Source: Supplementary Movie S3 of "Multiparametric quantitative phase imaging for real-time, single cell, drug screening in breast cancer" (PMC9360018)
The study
The authors use quantitative phase imaging, a label-free method that converts the phase shift of light passing through a cell into cell mass, to follow human breast cancer cell lines in 96-well plates with cancer drugs or solvent alone.

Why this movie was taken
It shows one entire field of view of MCF-7 cells, measured as cells or small clusters, in the solvent control (DMSO, no drug). Solvent was added about 3 h before imaging began. There is no stain or fluorescent marker: the colour is mass per area, from dark blue (0) through pale blue and yellow to dark red (1.5 pg/µm²), as on the bar at right. Single panel, 10× objective, in an incubator at 37 °C and 5% CO2. Each location was imaged every 20 min in a 72 h experiment; the printed clock reads 00 h in the first frame and 62 h in the last usable frame. Scale bar 200 µm.

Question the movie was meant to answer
How do MCF-7 cells and their mass behave over time without drug?

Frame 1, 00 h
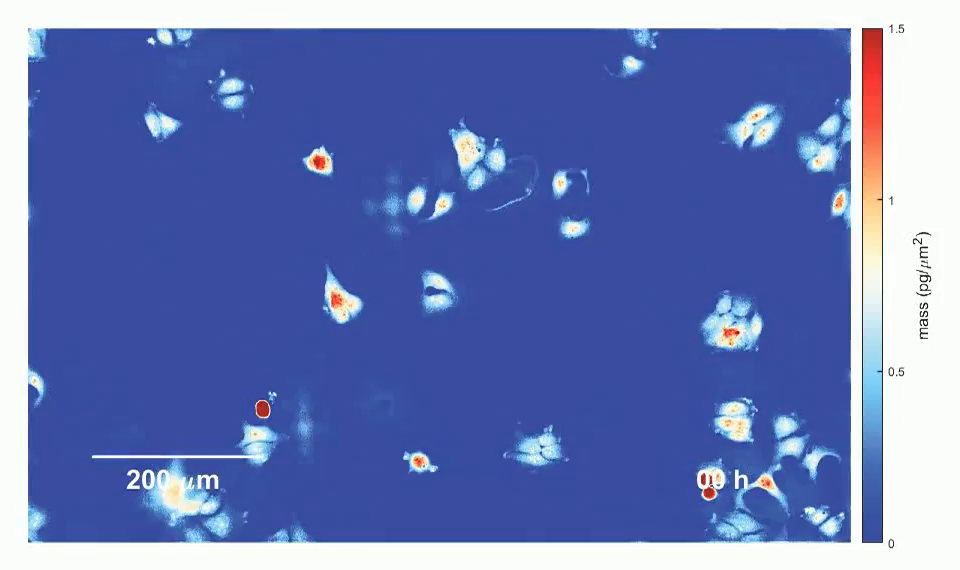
MCF-7 cells are oestrogen-receptor-positive human breast cancer cells that keep much of their epithelial character: they spread on the dish, hold their neighbours through E-cadherin junctions and typically grow as islands. A cycling cell takes up nutrients, builds mostly protein and roughly doubles its dry mass before dividing, so cell mass reports the balance of synthesis and loss without a label. Mass per area also depends on shape, because a cell that rounds up stacks the same mass over a smaller footprint. With DMSO alone, the experiment asks how growth, division and spontaneous death proceed without drug, the baseline for judging drug effects.

About 3 h after solvent addition, the population is sparse, with much free surface for expansion. Most cells are attached and spread, as single cells, pairs or compact islands with visible cell-cell boundaries; the pairs may be recent sisters, but one frame cannot show that. Several single cells and the middle of one island are denser, probably thicker there. Near the lower clusters, three small round bodies reach the top of the scale, two of them touching; they could be rounded mitotic cells or shrunken dying ones, and only their later behaviour can decide. Some cells have concave edges and thin curved processes, perhaps bordering lamellae too thin to register.

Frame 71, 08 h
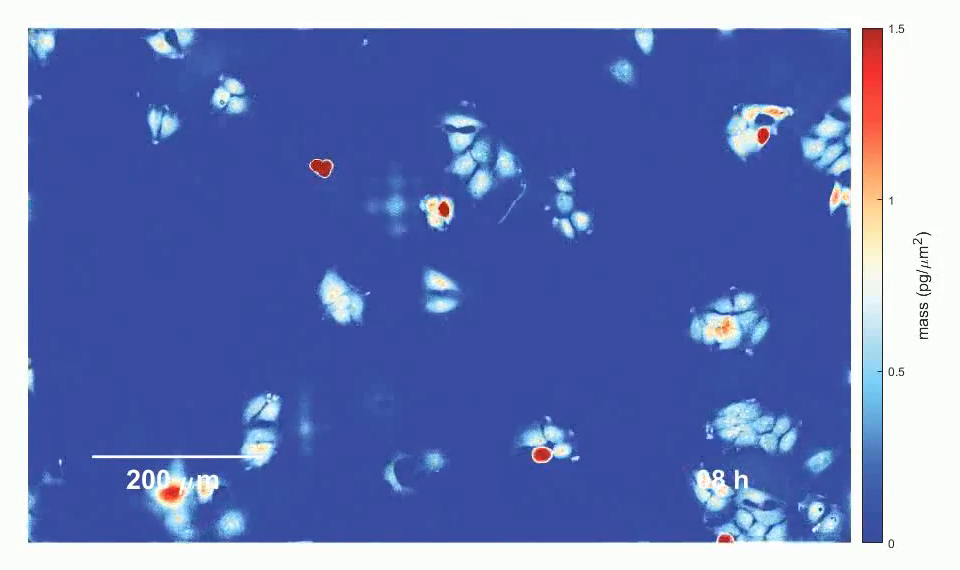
Without drug, the cells are cycling actively, and repeated divisions are turning singles and pairs into islands. The isolated cell low in the centre flattened, rounded to the top of the scale by 03 h, stayed round at 04 h and split by 05 h; its two daughters, each now near 200 pg, respread and drifted apart, and one has a crescent shape, probably a leading lamella. Two neighbouring singles right of centre divided around 03 to 04 h, leaving a four-cell group. Such rounding normally follows focal-adhesion disassembly and actomyosin cortical tension, concentrating mass until daughters flatten.

Of the dense bodies at 00 h, one split in two within 20 min and the other two flattened within the hour, favouring mitosis over death. The long-dense upper-left body became two round bodies at 07 h, each about 15 µm across and so as large as a whole mitotic cell here; it was probably two stacked cells, now dividing together. One island cell has newly rounded. At lower right, cells round in a burst between 01 and 05 h, then respread and join the adjacent island, so islands grow by merging as well as division. The persistently dense lower-left cluster is probably piled cells. No cell death is clear.

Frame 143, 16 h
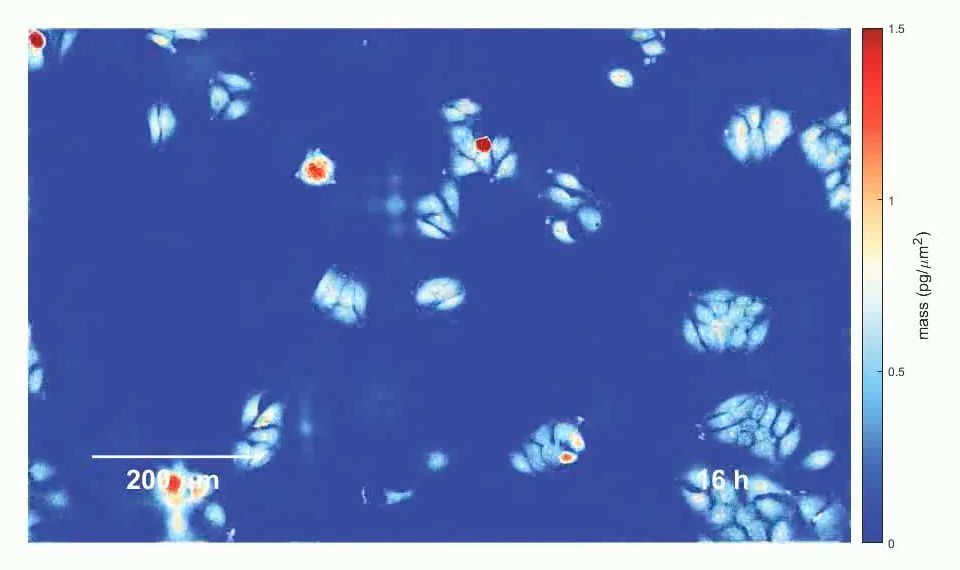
Without drug, the MCF-7 cells keep dividing, now mostly inside islands, so colonies enlarge where they stand. In the lower-central island, three divisions follow one another: the cell rounded at 08 h has respread by about 09 h, two dense daughters appear at its edge by 12 h, and another cell rounds at 14 h and is two small dense bodies by 15 to 16 h. Similar rounding and paired daughters pass through the upper-middle and two right-hand islands. These unsynchronised divisions suggest cells at different cycle stages. Each dense phase lasts only an hour or two; daughters then flatten back among neighbours, which probably re-form junctions with them.

The right-hand island's dense centre has thinned as its cells divided and the island widened, suggesting spreading rather than mass loss. The dense upper-left body, four-lobed by 09 h, has settled into a compact cluster: its two stacked cells probably divided together, and the four daughters stay piled instead of spreading apart. The crescent cell has drawn into a smaller, paler patch with about three-quarters of its sister's mass, so it is either thinner or losing mass. Death remains unproven.

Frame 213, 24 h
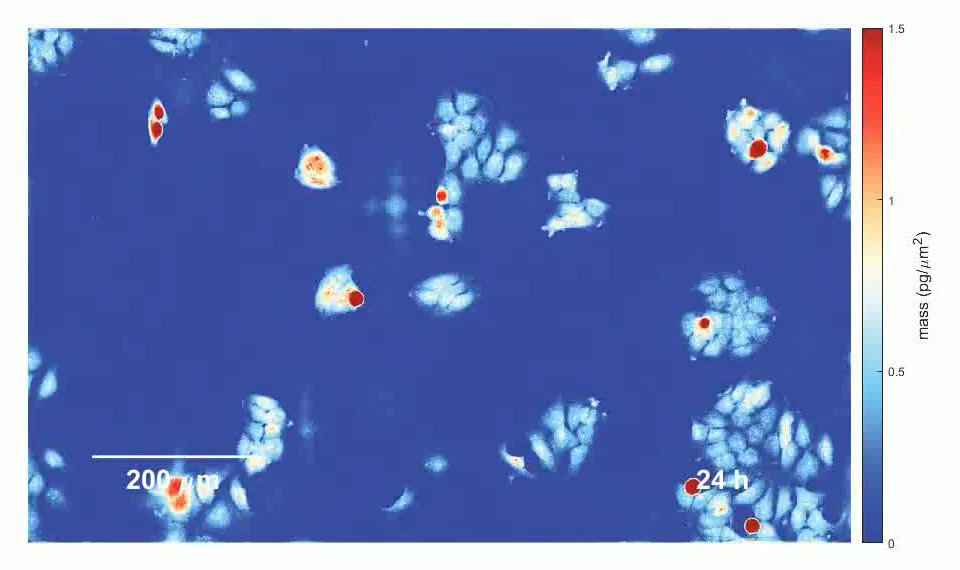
Without drug, the MCF-7 population passes through a wave of division. From about 17 h, and most densely at 18 to 20 h, many cells round in the two right-hand islands and in the group below them, and paired dense daughters then flatten back, so the islands gain many smaller cells. This clustering qualifies my earlier picture of unsynchronised divisions: island-mates are probably sisters or cousins that inherited similar cycle timing. In the four-cell group right of centre, born at about 03 to 04 h, all four cells divide between 20 and 23 h, implying a cycle of about 17 to 20 h, slightly shorter than the 20 to 22 h reported for untreated MCF-7 cells [PMC2747574]. The left-hand of two small central groups also divides, one cell after another, from 20 h. The upper-right single rounds at 20 h, becomes two by 21 h and respreads.

The compact upper-left cluster shows no new rounding, but its mass is spread more evenly over a wider footprint, so its stacked cells are probably flattening. The faint crescent cell persists and is better defined, weakening the mass-loss reading. A small dense body in the right-hand island at 24 h remains unresolved; no death is clear.

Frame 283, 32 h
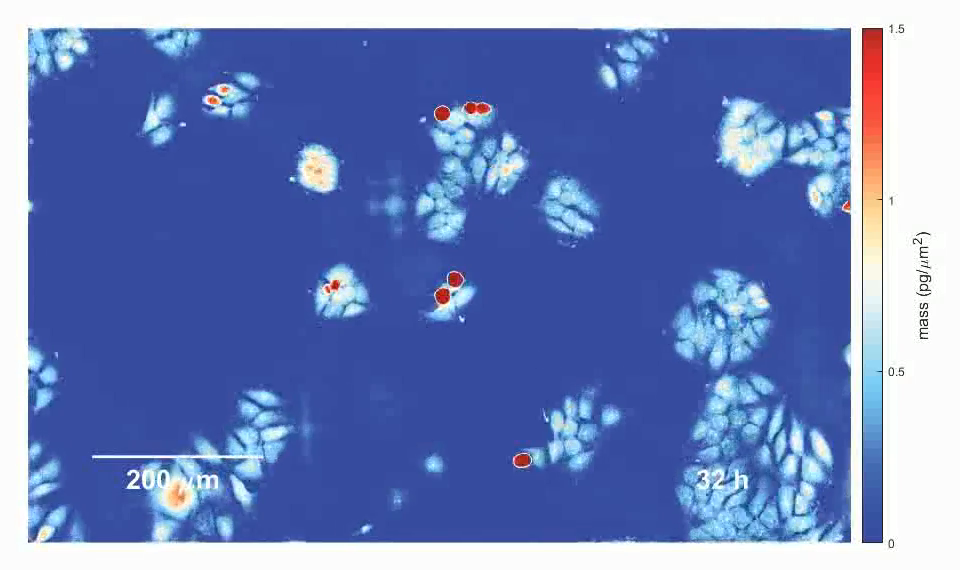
Without drug, the MCF-7 islands keep growing from within, and each dense mitotic phase still gives way to flat cells within an hour or two. The compact upper-left cluster shows two dense bodies by 26 h and at least five by 28 h, then settles again. That is 19 to 20 h after its division at 07 to 09 h, as expected if its four stacked daughters cycle nearly in step. The dense body in the right-hand island had flattened by 25 h, favouring mitosis.

Neighbours again round close together. In the lower-central island three cells divide in turn from 28 to 30 h, about 20 h after its first division, and the stretched cell beside it has now rounded, probably entering mitosis after retracting its lamella. The right-hand small central group shows dense daughters at 26 h, another rounding at 28 h and two large round cells now, consistent with inherited cycle timing.

The two upper-right islands now touch, and the lower-right groups form a nearly continuous sheet. The isolated crescent cell has faded to less than half its mass at 08 h while its footprint shrank, so spreading thin does not explain the change and it is probably losing mass. Its sister has kept most of its own mass. Death remains unproven.

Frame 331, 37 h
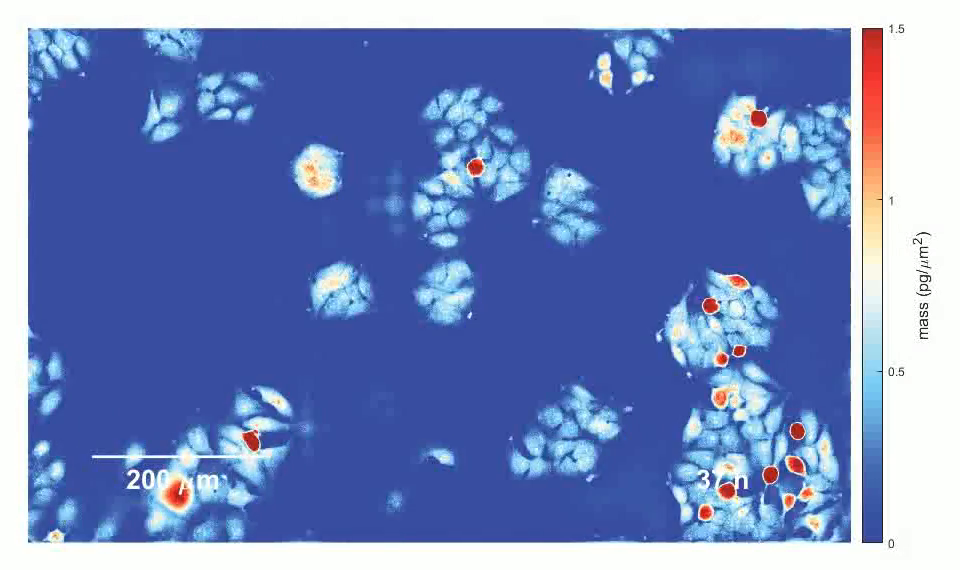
Without drug, a second large wave of division sweeps the lower-right sheet and the island above it: single cells rounded from about 35 h, and by 37 h roughly a dozen are dense, both whole round cells and small pairs that look like daughters. The earlier wave there peaked near 18 to 20 h, so the spacing supports a cycle of about 18 to 19 h, with related cells still partly in step. Cells inside the sheet round too, so contact has not visibly stopped cycling; gaps have opened among them, probably where rounding cells pull away from neighbours.

The two round cells in the right-hand small central group and the retracted cell beside the lower-central island divided within an hour and respread, confirming mitosis. Three more cells in that island divided by 34 h and another at 36 h, and their daughters have flattened.

The isolated cell that is now dense and crescent-shaped is the sister of the first crescent cell; it has gained mass and spread a lamella, but has not divided since 05 h, so it may be arrested or slow. The first crescent cell remains a small pale patch nearby, at about half its earlier mass. An angular dense cell in the lower-left island could be mitotic or dying.

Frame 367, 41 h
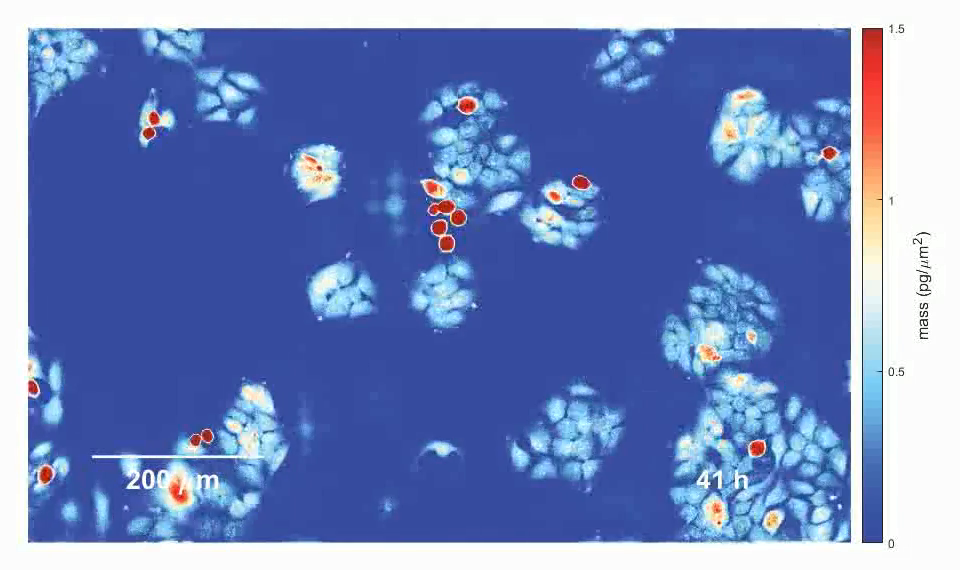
Without drug, the division wave moves on from the lower-right sheet to other islands, so synchrony looks local to each colony rather than field-wide. In the sheet and the island above it, rounded cells and paired daughters keep appearing until about 40 h. By 41 h nearly all have flattened into more numerous, smaller cells, and the gaps left by rounding have largely closed. The lower-left island has its own burst from 37 h, mostly along its upper right flank. The lower lobe of the upper-middle island goes from one round cell at 40 h to about six dense bodies at 41 h, probably related cells entering mitosis nearly together.

The group right of centre, which divided at 20 to 23 h, made one early division at 35 h and divides repeatedly from 38 h, a main interval near 17 to 18 h. The lower-central island, which divided between 28 and 36 h, stays quiet, as expected mid-cycle.

The angular lower-left cell split into two daughters just after 37 h, so it was mitotic. The isolated crescent sister persists undivided, and the first crescent cell keeps fading. No death is clear.

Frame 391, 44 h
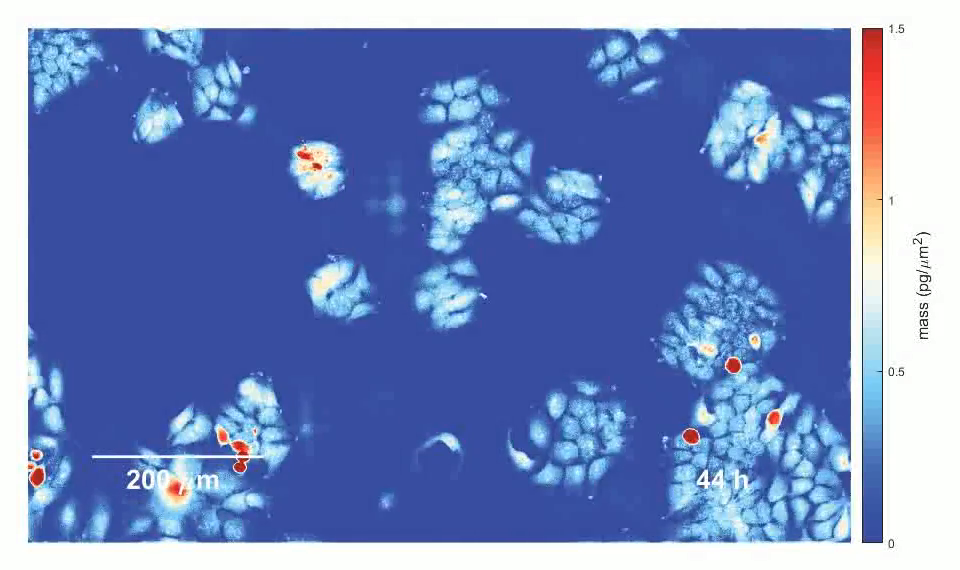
Without drug, the near-simultaneous division in the upper-middle island runs to completion: its rounded cells stay dense until about 42 h, then flatten within the hour into a lobe of smaller cells. Mass per area falls while the mass stays in place, as expected when daughters rebuild adhesions and spread. The group right of centre also finishes by about 43 h and now nearly bridges to that island.

Division then passes to other colonies. A small upper-left island gives successive rounded cells and pairs between 41 and 43 h, an upper-right island follows, and by 44 h dense bodies cluster in the lower-left island. The lower-right sheet keeps only a few rounded cells, stragglers after its wave. The lower-central island remains quiet, though one edge cell has curved into a bright crescent, probably spreading a thin lamella.

The dense lower-left spot has outlasted any normal mitosis, so piled cells remain likelier, though arrest or dying cells are possible. No death is clear.

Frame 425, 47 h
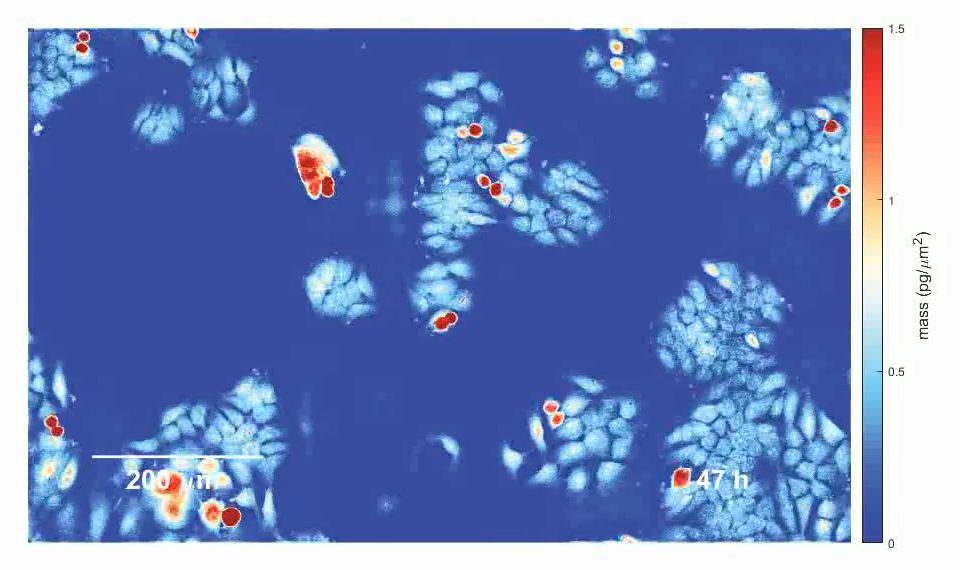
Without drug, division continues as local bursts. The compact upper-left cluster, which last divided around 26 to 28 h, becomes a knot of dense bodies from about 45 h and is still dense and now elongated at 47 h. That is an interval of roughly 18 to 20 h, and it fits related cells stacked together and cycling nearly in step.

Elsewhere cells divide one after another. A cell on the edge of the lower-right sheet stays round for about an hour, splits into two by 45 h, and its daughters flatten by 46 h. The upper-middle island gives successive pairs along its right flank. The lower-central island resumes with one round cell that becomes two daughters by 47 h, while its crescent edge cell retracts its long curved process.

Rounded cells now appear beside the dense lower-left pile, so division may be adding to it. In the island above the sheet, a small dense oval cell present since about 40 h has still not paired after some 7 h, far longer than the hour or two of mitosis here. It could be a delayed or dying cell; death remains unproven. The isolated crescent sister is still undivided.

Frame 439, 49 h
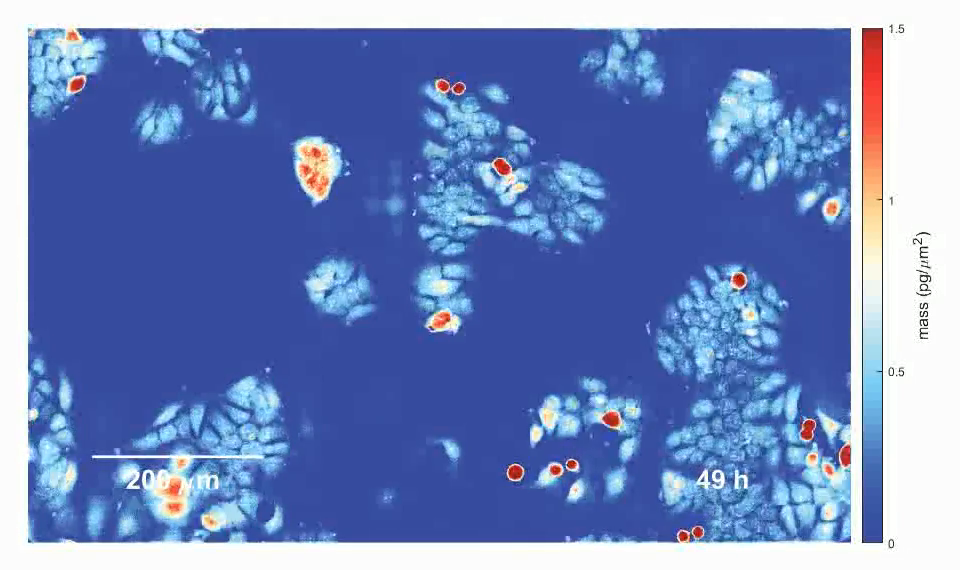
Without drug, the lower-central island now enters its own division wave. Three cells round by about 48 h; one has split in two before 49 h and the other two by 49 h, while the stretched edge cell and another island cell round in turn. This colony's previous divisions ran from 28 to 36 h and the new ones began near 47 h, so onset to onset is about 18 to 19 h, in line with the other colonies. A cell-free gap has opened in its middle, probably because rounding cells pull on and withdraw from neighbours.

The sheet's right flank also divides in succession, about ten hours after its main wave, so the merged sheet probably holds lineages at different cycle stages. The upper-left cluster loses its dense knots and evens out, supporting completed division and partial respreading. Rounded cells beside the lower-left pile divide and flatten, but the pile persists.

In the island above the sheet, the oval cell pales after about 8 h without ever rounding up normally, leaving small pale bodies with brief dense specks beside them. Delayed division and slow breakdown both fit. Other tiny dense bodies flicker nearby, smaller than usual daughters; they could be apoptotic fragments, but death remains unproven.

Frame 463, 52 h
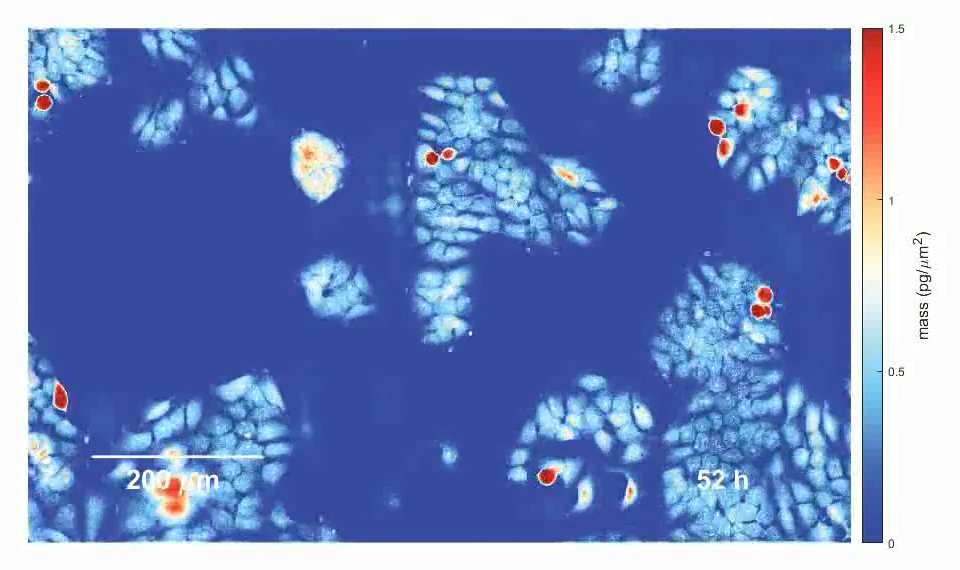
Without drug, the cells divide mostly in small groups. In the right lobe of the upper-middle island, two neighbours round from about 50 h, each splits into two daughters by 51 h, and these have largely flattened by 52 h, so rounding, division and respreading take under two hours. Cells along this island's top and left edges divide close in time.

The lower-central island continues its wave: two more cells divide and flatten, and another is now round. Two crescent cells bordering its gap have narrowed and become denser, probably retracting lamellae before mitosis. The sheet's right flank has respread, and the upper-left cluster keeps thinning, consistent with its post-mitotic cells spreading.

In the island above the sheet, a small irregular dense body, seen on and off in about the same place since 47 h, never forms a clear pair and is gone by 51 h. With the paled oval cell nearby, this is the best candidate yet for apoptosis or extrusion, but not proof. The isolated crescent sister has withdrawn into a faint compact patch without rounding densely.

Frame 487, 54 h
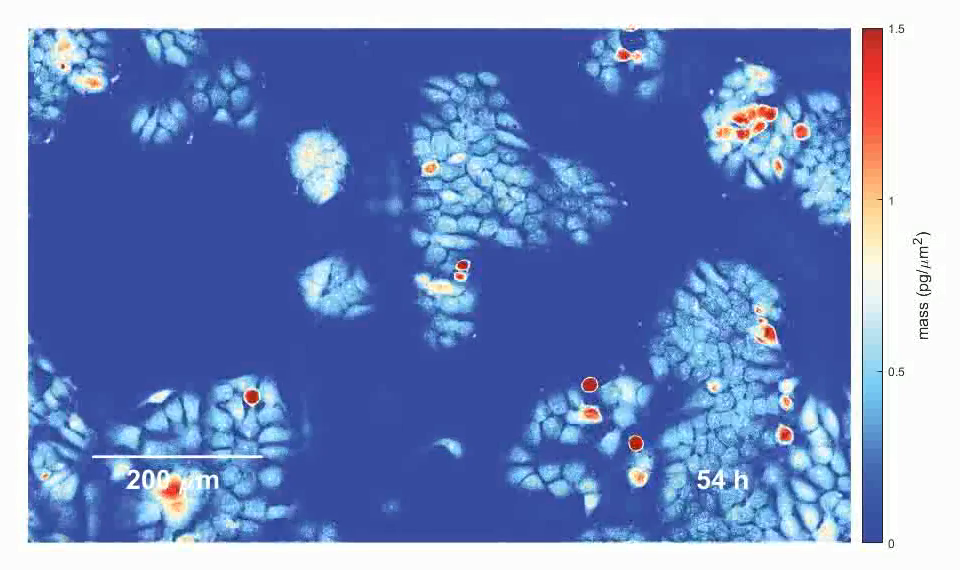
Without drug, the lower-central island shows how a spread cell prepares to divide. The two crescent cells bordering its gap finish retracting and round in turn. The first is two daughters by 53 h and the second by about 54 h, which confirms the earlier guess of retraction before mitosis. Each then flattens quickly, probably as daughters rebuild adhesions. A cell on the island's upper right also divides and flattens, while others newly round.

Local bursts continue elsewhere. The upper-left corner colony reaches about six dense bodies near 53 to 54 h and largely flattens by 54 h, whereas the upper-right island is now building a cluster of its own.

In the island above the sheet, the dense cells seen at 52 h divided and flattened. An irregular dense body with small specks then appears; it could be fragmenting or mitotic, so death remains unproven. The isolated cell has re-formed a crescent, so it is still motile and was not dying when it withdrew.

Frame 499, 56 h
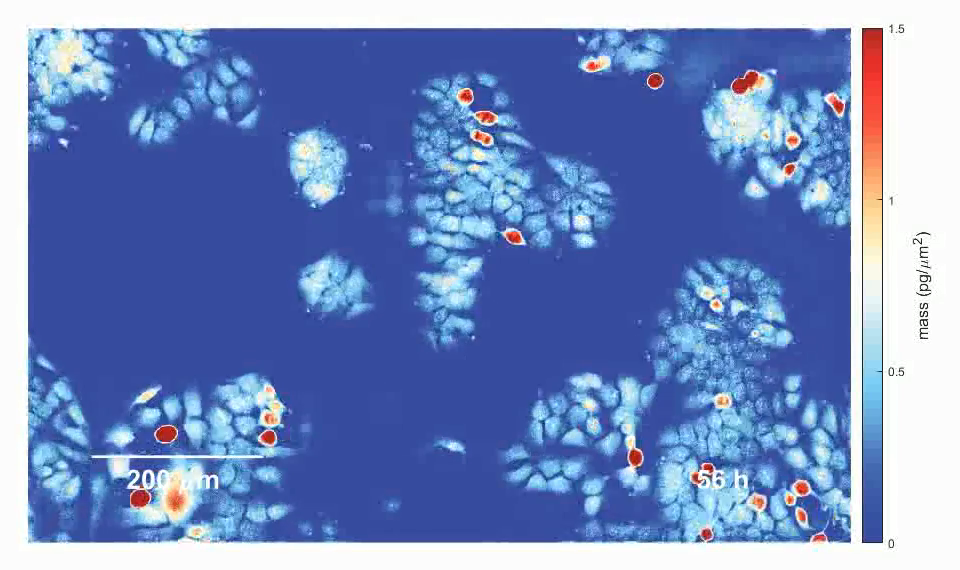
Without drug, the island above the lower-right sheet and the sheet itself begin another round of division. Five or so cells in the island round or split around 55 h and have largely flattened by 56 h, while a new group of rounded cells appears in the sheet's lower right. The sheet's earlier bursts came at 01 to 05 h, about 17 to 24 h and 35 to 41 h, so the spacing again fits a cycle of about 17 to 20 h. The bodies are so far fewer and more scattered, so relatives are probably drifting out of step.

The irregular dense body on the island's right edge rounded up, became two daughters by 55 h and respread; it was mitotic, not dying.

In the lower-central island, three rounded cells divide in succession, and the cell below them then rounds. The upper-right cluster flattens by 55 h, followed by rounding at its top edge and in the adjoining island. The isolated crescent sister shrinks to a thin streak, still undivided.

